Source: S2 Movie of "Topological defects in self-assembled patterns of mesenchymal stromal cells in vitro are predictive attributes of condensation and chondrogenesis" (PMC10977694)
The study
The authors grow these cells as flat layers in ordinary expansion culture, without chemical induction of differentiation, image how the cells arrange themselves, and test whether measurements of that arrangement relate to a cell batch's ability to form cartilage in a separate assay.

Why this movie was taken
It is part of the basic description of the culture. Cells were seeded very sparsely (100 cells/cm2) in a glass-bottom dish and filmed live for 14 days with a 10X objective. This file is the last 3 days of that recording. Imaging is phase contrast, with no fluorescent marker. Left: stitched overview; right: enlargement of the yellow box. The printed clock gives days, from 10.844 to 13.928; images were captured every 15 min, but the 75 frames here work out at about 1 h apart. The overview was enlarged from 4x4 to 5x5 tiles on day 12, so black margins and visible tile seams come from the imaging. No scale bar.

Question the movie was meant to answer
How do the density, arrangement and movement of the cells change, if at all, over this period?

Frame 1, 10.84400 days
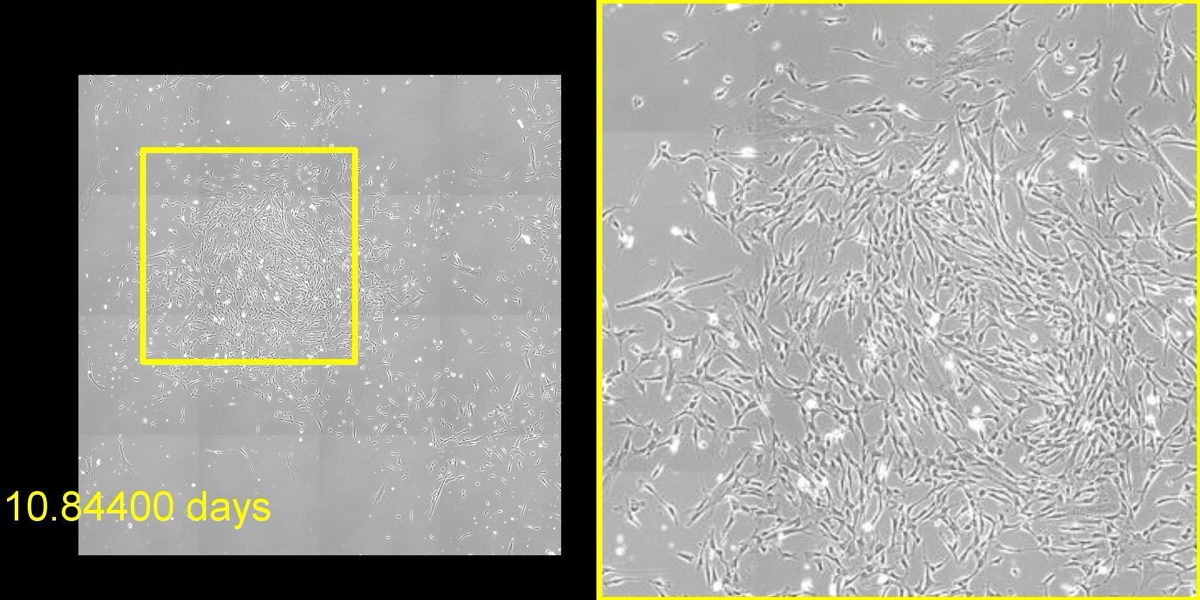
Mesenchymal stromal cells from marrow are adherent, fibroblast-like cells that crawl by extending actin-rich protrusions, gripping the substrate through integrins and pulling up the rear. Seeded as sparsely as here, single founders are known to divide into separate colonies, so the crowded patch in the enlargement is probably largely one founder's progeny, though merging neighbours could also contribute. As such elongated cells become crowded, collisions and mutual steering tend to align them, much like rods in a liquid crystal. The recording asks whether proliferation and crowding over three days change density, alignment and movement; no differentiation has been induced.

At day 10.84 the colony is well established but not confluent. In its interior, slender spindle cells lie side by side in short streams whose directions differ from one neighbourhood to the next, so order is local, with bare gaps between streams. Toward the margin, cells are sparser, more branched and point in many directions, and much of the surrounding dish is nearly empty, leaving room to spread. A few larger, flatter cells lie outside the colony, a sign of heterogeneity. The bright round bodies could be cells rounded for mitosis or dying, detached cells; one frame cannot separate these, or show movement.

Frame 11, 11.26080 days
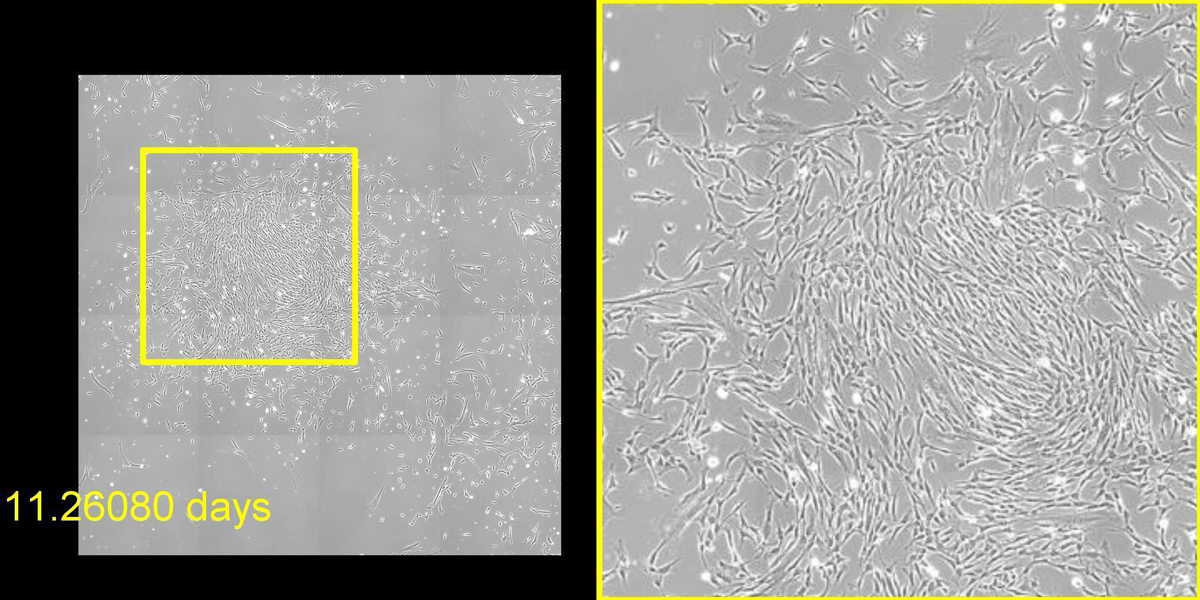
Over these ten hours the colony's interior goes from a patchwork of short streams to one broad, coherent sheet. Small gaps between streams shrink or close by about day 11.18, and by 11.26 spindle cells across the centre and inner right lie nearly parallel and evenly spaced. Neighbouring groups still point elsewhere, with bends between them, so order has grown in range but is not colony-wide. Cells have probably divided into the gaps while crawling and steering along one another; marrow stromal cells elsewhere average about 20 h per division (PMC13473582), so ten hours is short for a full doubling and rearrangement likely contributes much of the change.

Bright round bodies appear and vanish among the crowded cells between successive views. At the left margin one isolated bright body with two dark centres, at day 10.89, stretches into a pair of spindles joined by a thin bridge by 10.97, almost certainly a division. That favours mitotic rounding for many others, though some are probably drifting dead cells.

Margin cells change position and shape but stay branched and poorly aligned, while the dense region's edge advances by about a tenth of its radius. Alignment is therefore strongest where contacts are most frequent, consistent with crowding driving it.

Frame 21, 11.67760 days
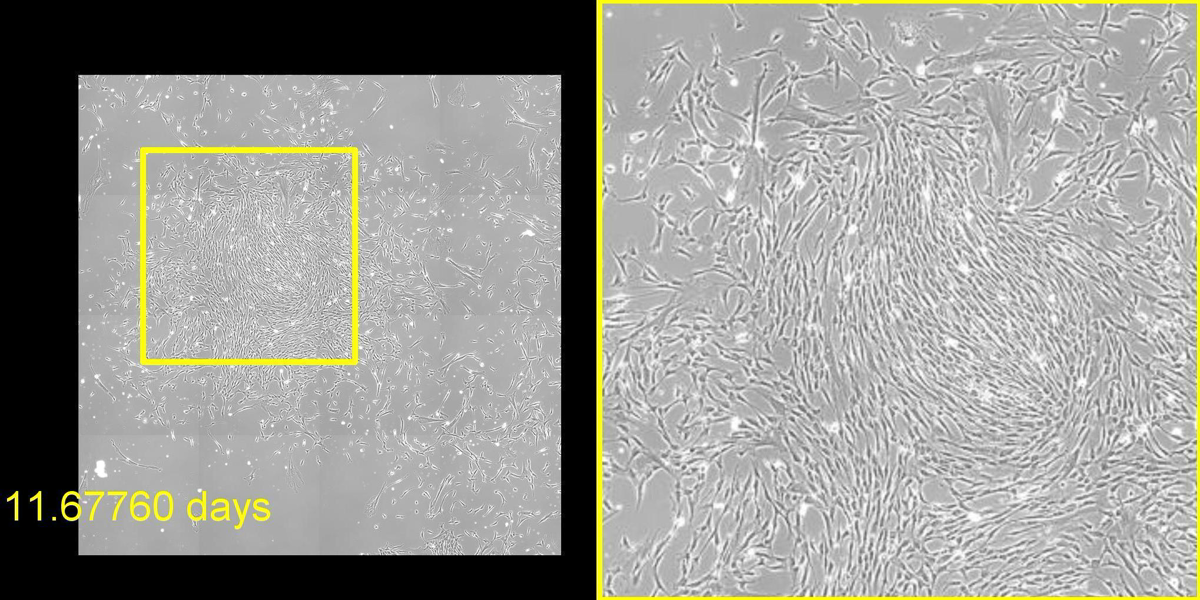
The aligned sheet is recruiting its neighbours. Spindle cells along its upper flank, loosely ordered at day 11.26, turn into a dense stream that by about day 11.55 curves smoothly into the central diagonal sheet. The gaps along its right side also narrow. Orientation bends gradually between these groups, as expected if each cell aligns with those it touches. Interior cells look more closely packed, so division probably adds to the crowding, although no cell was followed through one.

A broad, fan-shaped flat patch at the upper margin barely moves over these ten hours, while spindle cells pack around its base and change places beside it. Its striations suggest stress fibres in one or a few large, strongly adherent cells, which may act as an obstacle that the smaller, more mobile cells steer around.

Margin cells stay branched and keep rearranging: the strand reaching out on the left breaks up, while cells accumulate in the upper fringe without aligning.

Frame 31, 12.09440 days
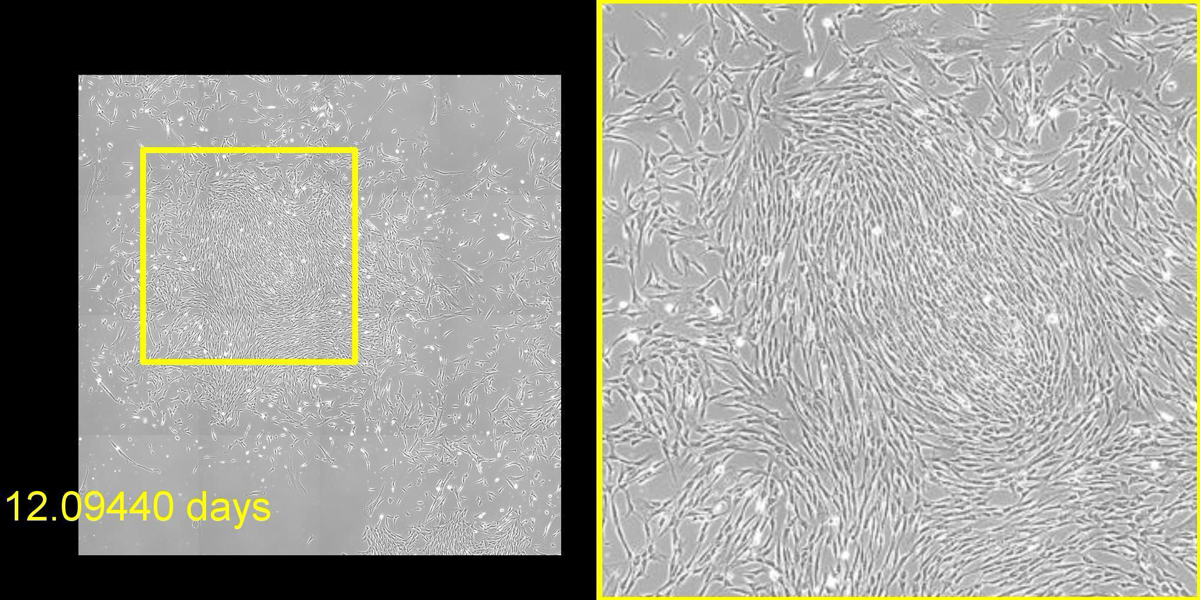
The ordered sheet has grown into one large oval domain, its cells bending around its ends. The upper cells, frayed and pointing outward at day 11.68, turn sideways from about day 11.80. By day 12.09 they form a dense arched cap, continuous with the steep streams on the left flank and the diagonal cells on the right. Cells probably turn along an edge because their neighbours there are all on one side, although crawling along the rim would look similar.

The striated flat patch narrows by day 11.80, is a faint remnant by about 11.93 and can no longer be made out by about 12.0, while spindle cells close over much of its site. Any obstacle it made was therefore temporary: its cell or cells probably lost adhesion and retracted or crawled away, though being overgrown is possible. Streams arriving at different angles still meet three ways near its former foot, so the mismatch there outlasts the flat cell.

Interior cells look shorter-spaced and more uniform, consistent with continued division. The colony's edge keeps advancing, and a second dense group grows into view at the lower edge of the wider field. Left-margin cells remain sparse and branched, so order still follows crowding.

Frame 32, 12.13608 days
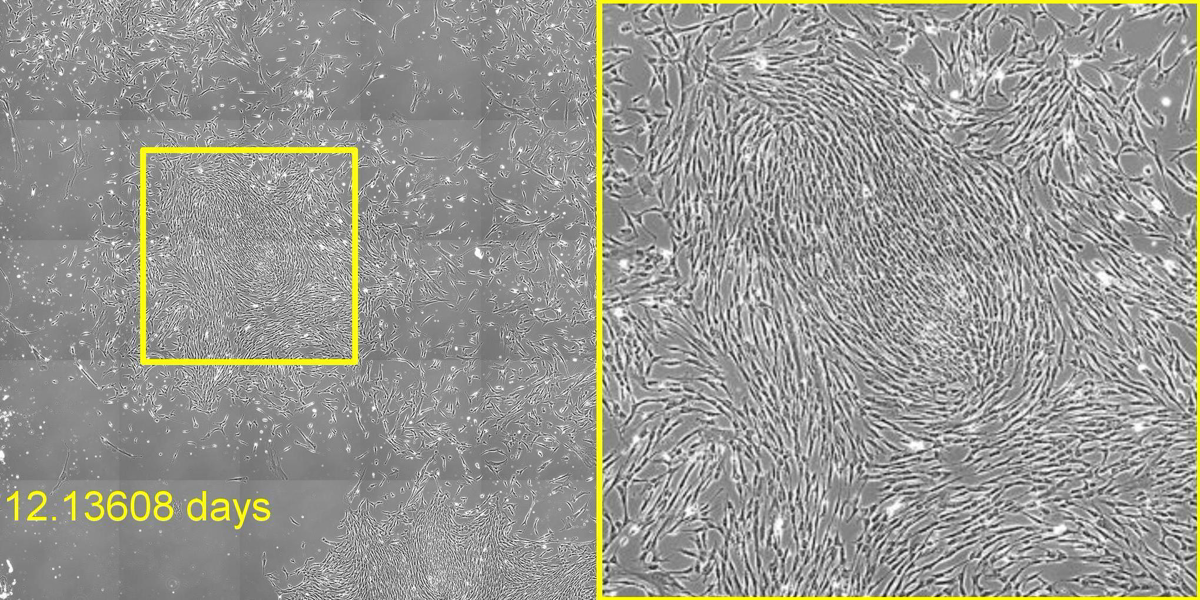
The colony keeps its architecture over this single hour. The oval domain, its arched cap and the steep left-flank streams persist, and their apparent shared displacement in the enlargement coincides with the change to 5x5 tiles, so it should not be read as migration or spreading. Crawling and division probably continue, but add too little in an hour to shift density or alignment measurably.

The wider view shows that this colony is one of several cell populations. A second dense patch lies toward the lower right, with packed cells ending fairly sharply against bare dish. Looser, branched cells lie above and between the patches, while the left side holds only scattered cells, some very long. This supports local growth from separate founders, though lineage is untested, and leaves merging of neighbours possible.

Many small round bodies lie alone on bare dish, away from crowded cells; these are more likely detached cells or debris than mitoses, so the earlier mitotic reading suits only some interior ones.

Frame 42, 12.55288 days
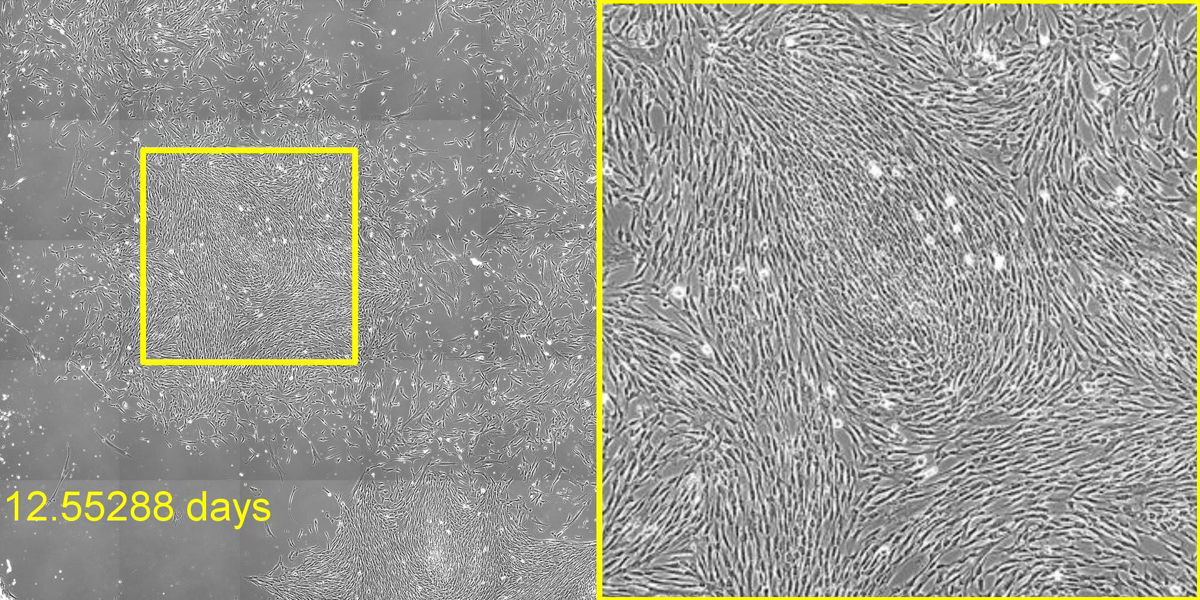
The cells flanking the oval domain are now crowding enough to order themselves. Along its right side, loose spindle cells fill the bare gaps by about day 12.43 and become a dense diagonal stream merging with the domain. Below it, cells join into a long sideways stream, and many gaps on the left flank close as cells there lie more steeply. Order is thus reaching cells that were branched and sparse earlier, still following local density. Division and crawling probably both contribute; scattered round bodies turn over between views, consistent with mitoses.

The streams do not fuse into one direction. Three-way junctions hold their places all ten hours at the upper right, at the domain's lower right and just below it, each resembling a −1/2 orientation defect in a liquid crystal, where neighbours cannot all align. The domain's rounded lower end, where cells wrap around like a comet head, is the opposite, +1/2 kind, and creeps inward along the domain's axis by roughly a cell length.

The colony also spreads: its edge advances by about a tenth of its radius, most visibly below and to the left, so new ground is covered as gaps fill. The second patch's centre stays densely packed.

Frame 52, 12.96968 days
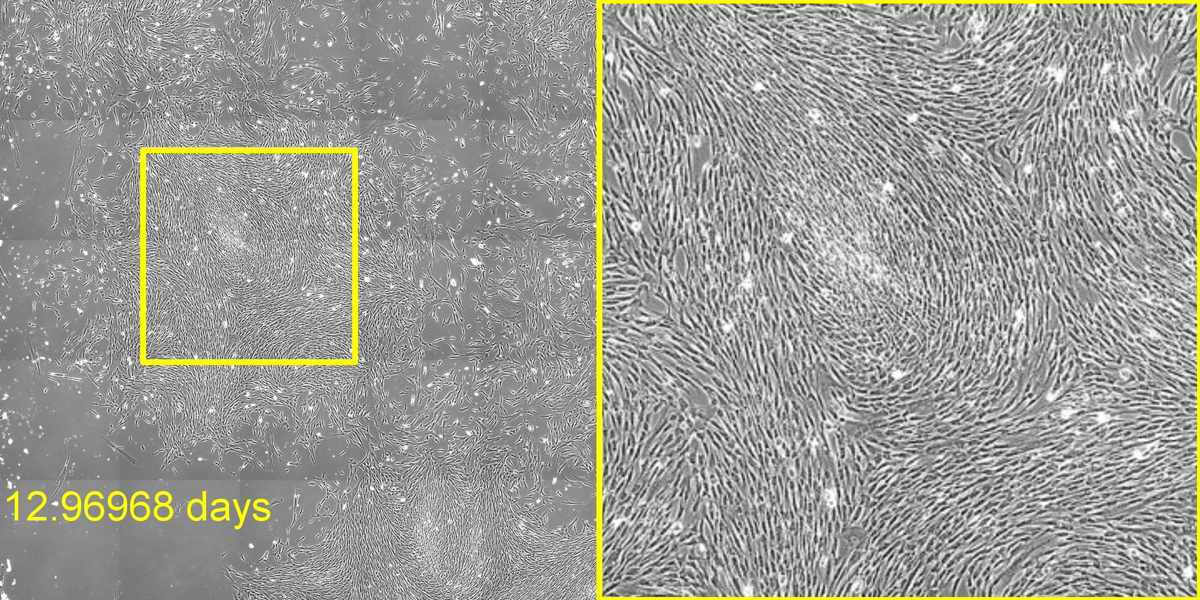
The oval domain's core is now probably getting thicker as well as more crowded. Near-parallel spindle cells at its centre, only faintly brighter than their neighbours at day 12.55, become a phase-bright streak along the cell axis by about day 12.68, then a broader, blurred patch by 12.97. In phase contrast this suggests cells that are narrower and taller, or beginning to overlap, because the substrate there has little space left. Accumulated matrix could contribute; a general focus change is unlikely, since surrounding cells stay sharp. The second patch already had such a bright core, so dense colonies may share this stage.

Most of a cluster of bright round bodies in the domain is gone within two hours, with the sheet left intact, which fits brief mitotic rounding, though no daughters were followed. The largest stays bright for at least four hours, too long for an ordinary mitosis, so it is more likely a dying or loosely attached cell.

Flank gaps keep narrowing, yet the three junctions persist. The domain's rounded lower end continues inward by about two cell lengths, so the domain is shortening from below. The colony's edge advances again by about a tenth of its radius, and the second patch's tapered edge also moves over bare dish, so spreading accompanies infilling.

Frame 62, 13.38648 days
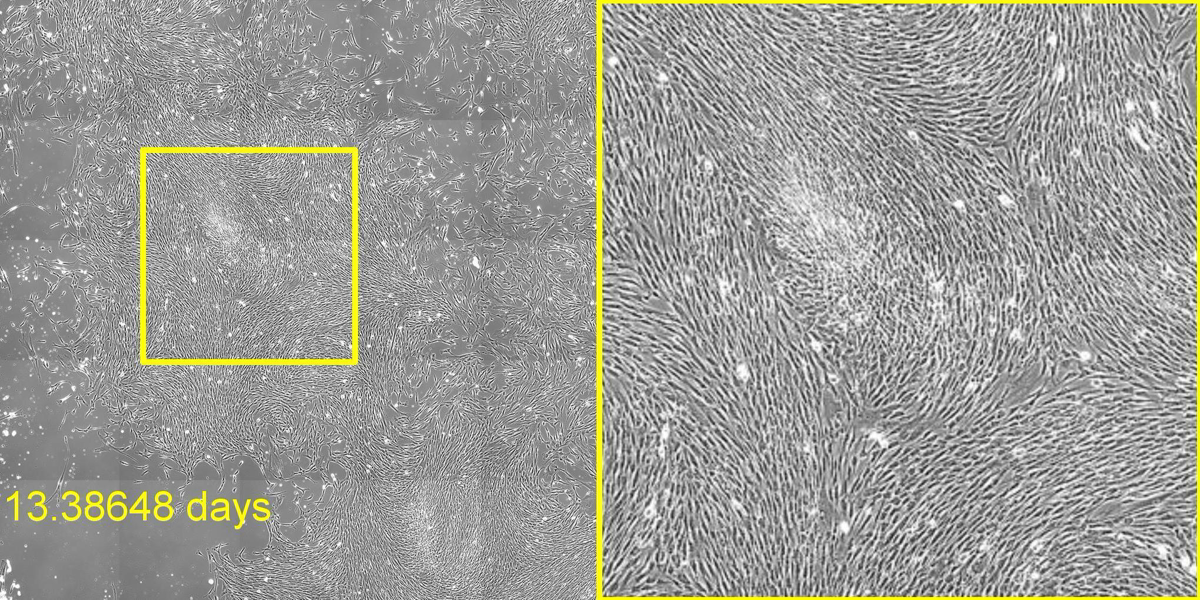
The oval domain now loses its rounded lower end, because cells there turn from running around it to running along its length. Until about day 13.0 long curved spindles wrapped sideways beneath the core, above a three-way junction. The rounded end and the junction then close on each other, the cells between them become short profiles whose direction is hard to read, and by about day 13.3 both features are gone; by 13.39 the cells there lie steeply, though order is still recovering. In liquid crystal terms a +1/2 and a −1/2 orientation defect have met and cancelled, as seen in other spindle cells such as myoblast sheets (PMC10019763). The disordered look is thus probably a stage of realignment, with crowding or overlap possibly adding to it.

The core stays overcrowded. Its phase-bright area nearly doubles over these ten hours and moves about two cell lengths along the cell axis toward the arched cap, which supports lasting thickening or overlap, although phase contrast cannot count layers.

On the left flank, gaps still open at day 13.05 are mostly closed by 13.39, and the fanned cells there merge into smooth streams. Thinly covered areas remain where streams meet below the domain and along its lower right border. The upper right and lower right junctions persist, so not every mismatch is resolved.

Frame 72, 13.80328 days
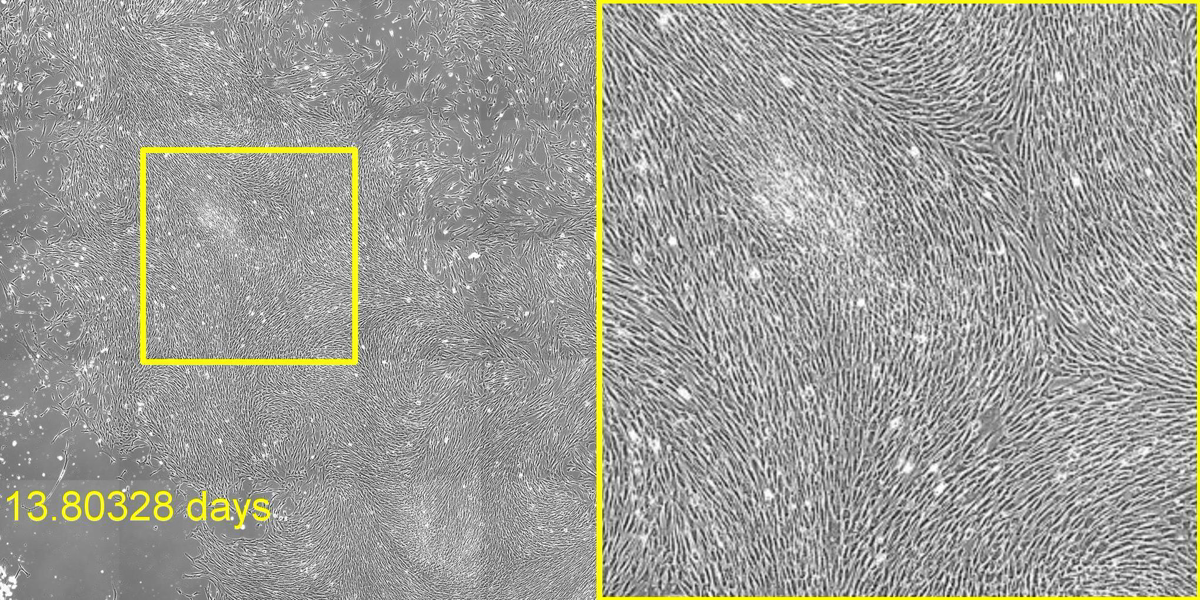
The realigned cells below the core settle into a continuous sheet, completing the loss of the domain's lower border. Parallel steep spindles replace the remaining short, hard-to-read profiles, run on into the lower stream and fan out to the right; their local order rises until about day 13.7 and then levels off. The thin seam below the domain closes by about day 13.6, and the lower right one shrinks to a small gap. Cells there probably kept dividing, crawling and turning along their neighbours. The bright core remains hard to read, persisting with a more diffuse edge, consistent with lasting overlap or thickening.

Mismatch is not gone: the upper right and lower right three-way junctions both persist, the latter now drawn more sharply as the gaps around it fill. With no rounded end left nearby to cancel them, they may be hard to remove.

From about day 13.6 cells in the left half of the colony shift less along their own axis from one hour to the next than they did a day earlier, so the sheet may be starting to settle there. In the wider culture, cells fill much of the bare dish between this colony and the second patch, so neighbouring populations are joining, while the far left stays sparse.

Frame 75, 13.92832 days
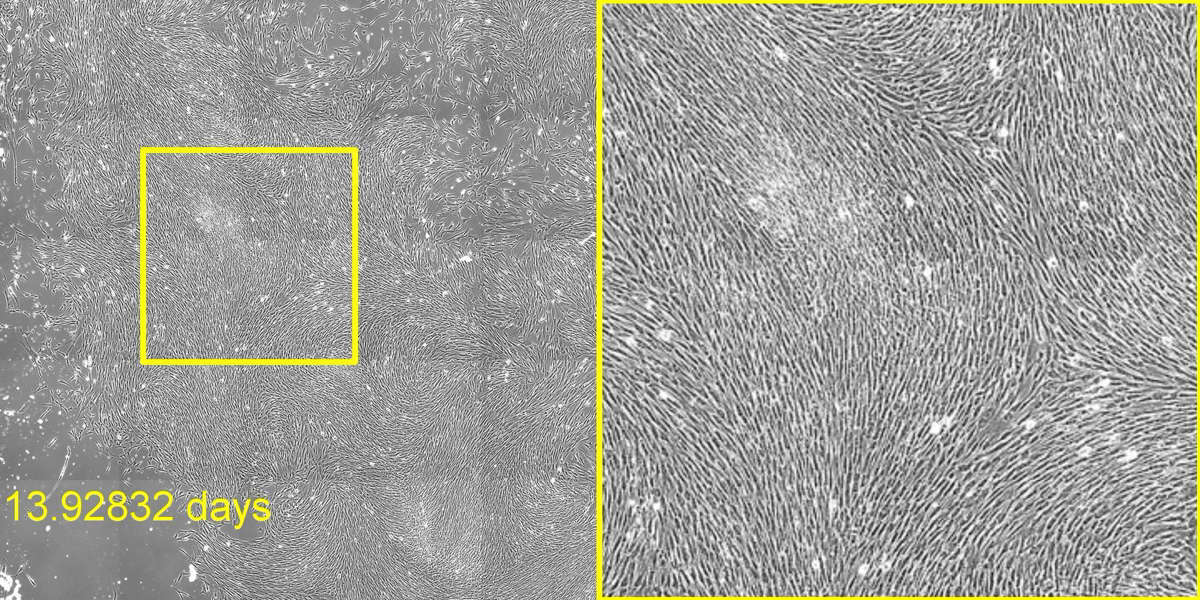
The sheet keeps its architecture over these last three hours, so crowded cells are now shifting and turning within a settled pattern. The steep spindles below the core stay continuous with the lower stream, and the bright core changes little beyond hour-to-hour variation. Both three-way junctions persist, and the small gap near the lower one remains. Round bodies still come and go within an hour, including a new scatter in the lower right streams, but there are about a third fewer than around day 13.2. If many are mitoses, as is likely though unproven for most, crowding has not stopped division but may be reducing it.

Hour-to-hour displacement also looks smaller: successive images match about twice as well as around day 12.8 in the left half and little better in the lower right streams, and the spread of shifts along the cell axis is about a third narrower. Crowding is a natural cause, but ageing medium or handling could act too.

Over the three days, gaps filled while the colony's edge advanced steadily. Local streams merged into long, curving domains, as some mismatches cancelled and two junctions stayed. Sparse areas at the far left and upper right still hold branched, poorly aligned cells, so order continues to follow local density.

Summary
Marrow stromal cells crawl, divide and steer along the neighbours they touch, so a sparse culture becomes an ordered sheet as contacts multiply. At day 10.84 the colony held short, mismatched streams with bare gaps between them, surrounded by sparse, branched cells. By day 11.26 the interior streams had merged into a broad, nearly parallel sheet. This recruited neighbouring cells by day 11.68 and became an oval domain with an arched cap by day 12.09, while the colony's edge kept advancing. From day 12.43 the flanks filled and aligned, leaving three-way junctions where streams met at different angles. The domain's core turned phase-bright from about day 12.68, probably through thickening or overlap. Around day 13.1 to 13.4 the domain's rounded lower end met the junction below it and both vanished, as the cells there turned to join the lower streams. By day 13.93 the sheet was nearly continuous and joined to neighbouring populations, cells on its left were shifting less each hour, and far-left and upper-right areas stayed sparse. Division probably supplied most of the added cells; one margin cell could be followed dividing at about day 10.9.

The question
The movie answers most of this. Density clearly rises, by infilling and by spreading: bare gaps in the enlargement shrink from roughly a quarter of the area at day 10.84 to almost none by 12.97, while the dense region's radius grows about 40% between 10.84 and 12.09 and keeps growing. Arrangement also clearly changes, from short local streams (10.84) to a coherent domain (11.68), then long, curving streams in which some mismatches cancel (near 13.3) and two junctions last to the end. Movement is answered partly. Cells shift mainly along their own axis, and this hourly shift looks steady from about day 12.35 to 13.2, then shrinks by about a third by the last hours, mostly in the left half. Crowding may cause it, but shifts were also small for a few hours after the tile change at day 12, so culture handling or medium could matter. Single cells were not tracked, the missing scale bar prevents speeds, and one culture cannot show how typical this is.

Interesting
1. Orientation mismatches behave like liquid crystal defects. The domain's rounded lower end (+1/2) crept inward from about day 12.1 and cancelled with a three-way junction (−1/2) near day 13.3, while the upper right and lower right junctions, already present by day 12.1, barely moved. The cancellation is clear, its mechanical cause a guess. Traction force microscopy and nuclear tracking could test whether active pulling drives it and whether lasting junctions collect or lose cells.

2. A phase-bright core appears within the aligned domain, grows and drifts toward the arched cap; the second dense patch also has one. In myoblast sheets, second layers start at +1/2 defects that stay still (PMC10019763), but here the core forms beside one that is moving. Cells may be overlapping, growing taller or depositing matrix, perhaps an early step toward condensation. I am fairly confident of lasting local thickening, but not of its cause or fate. Confocal stacks with nuclear, actin, N-cadherin and collagen labels could separate these.

3. Round bodies keep appearing and vanishing through day 13.93 but become about a third fewer after about day 13.4, suggesting that crowding slows division without stopping it. Confidence is moderate, because dead cells look similar. A histone reporter with a death dye, plus EdU labelling mapped against local density, would test it.

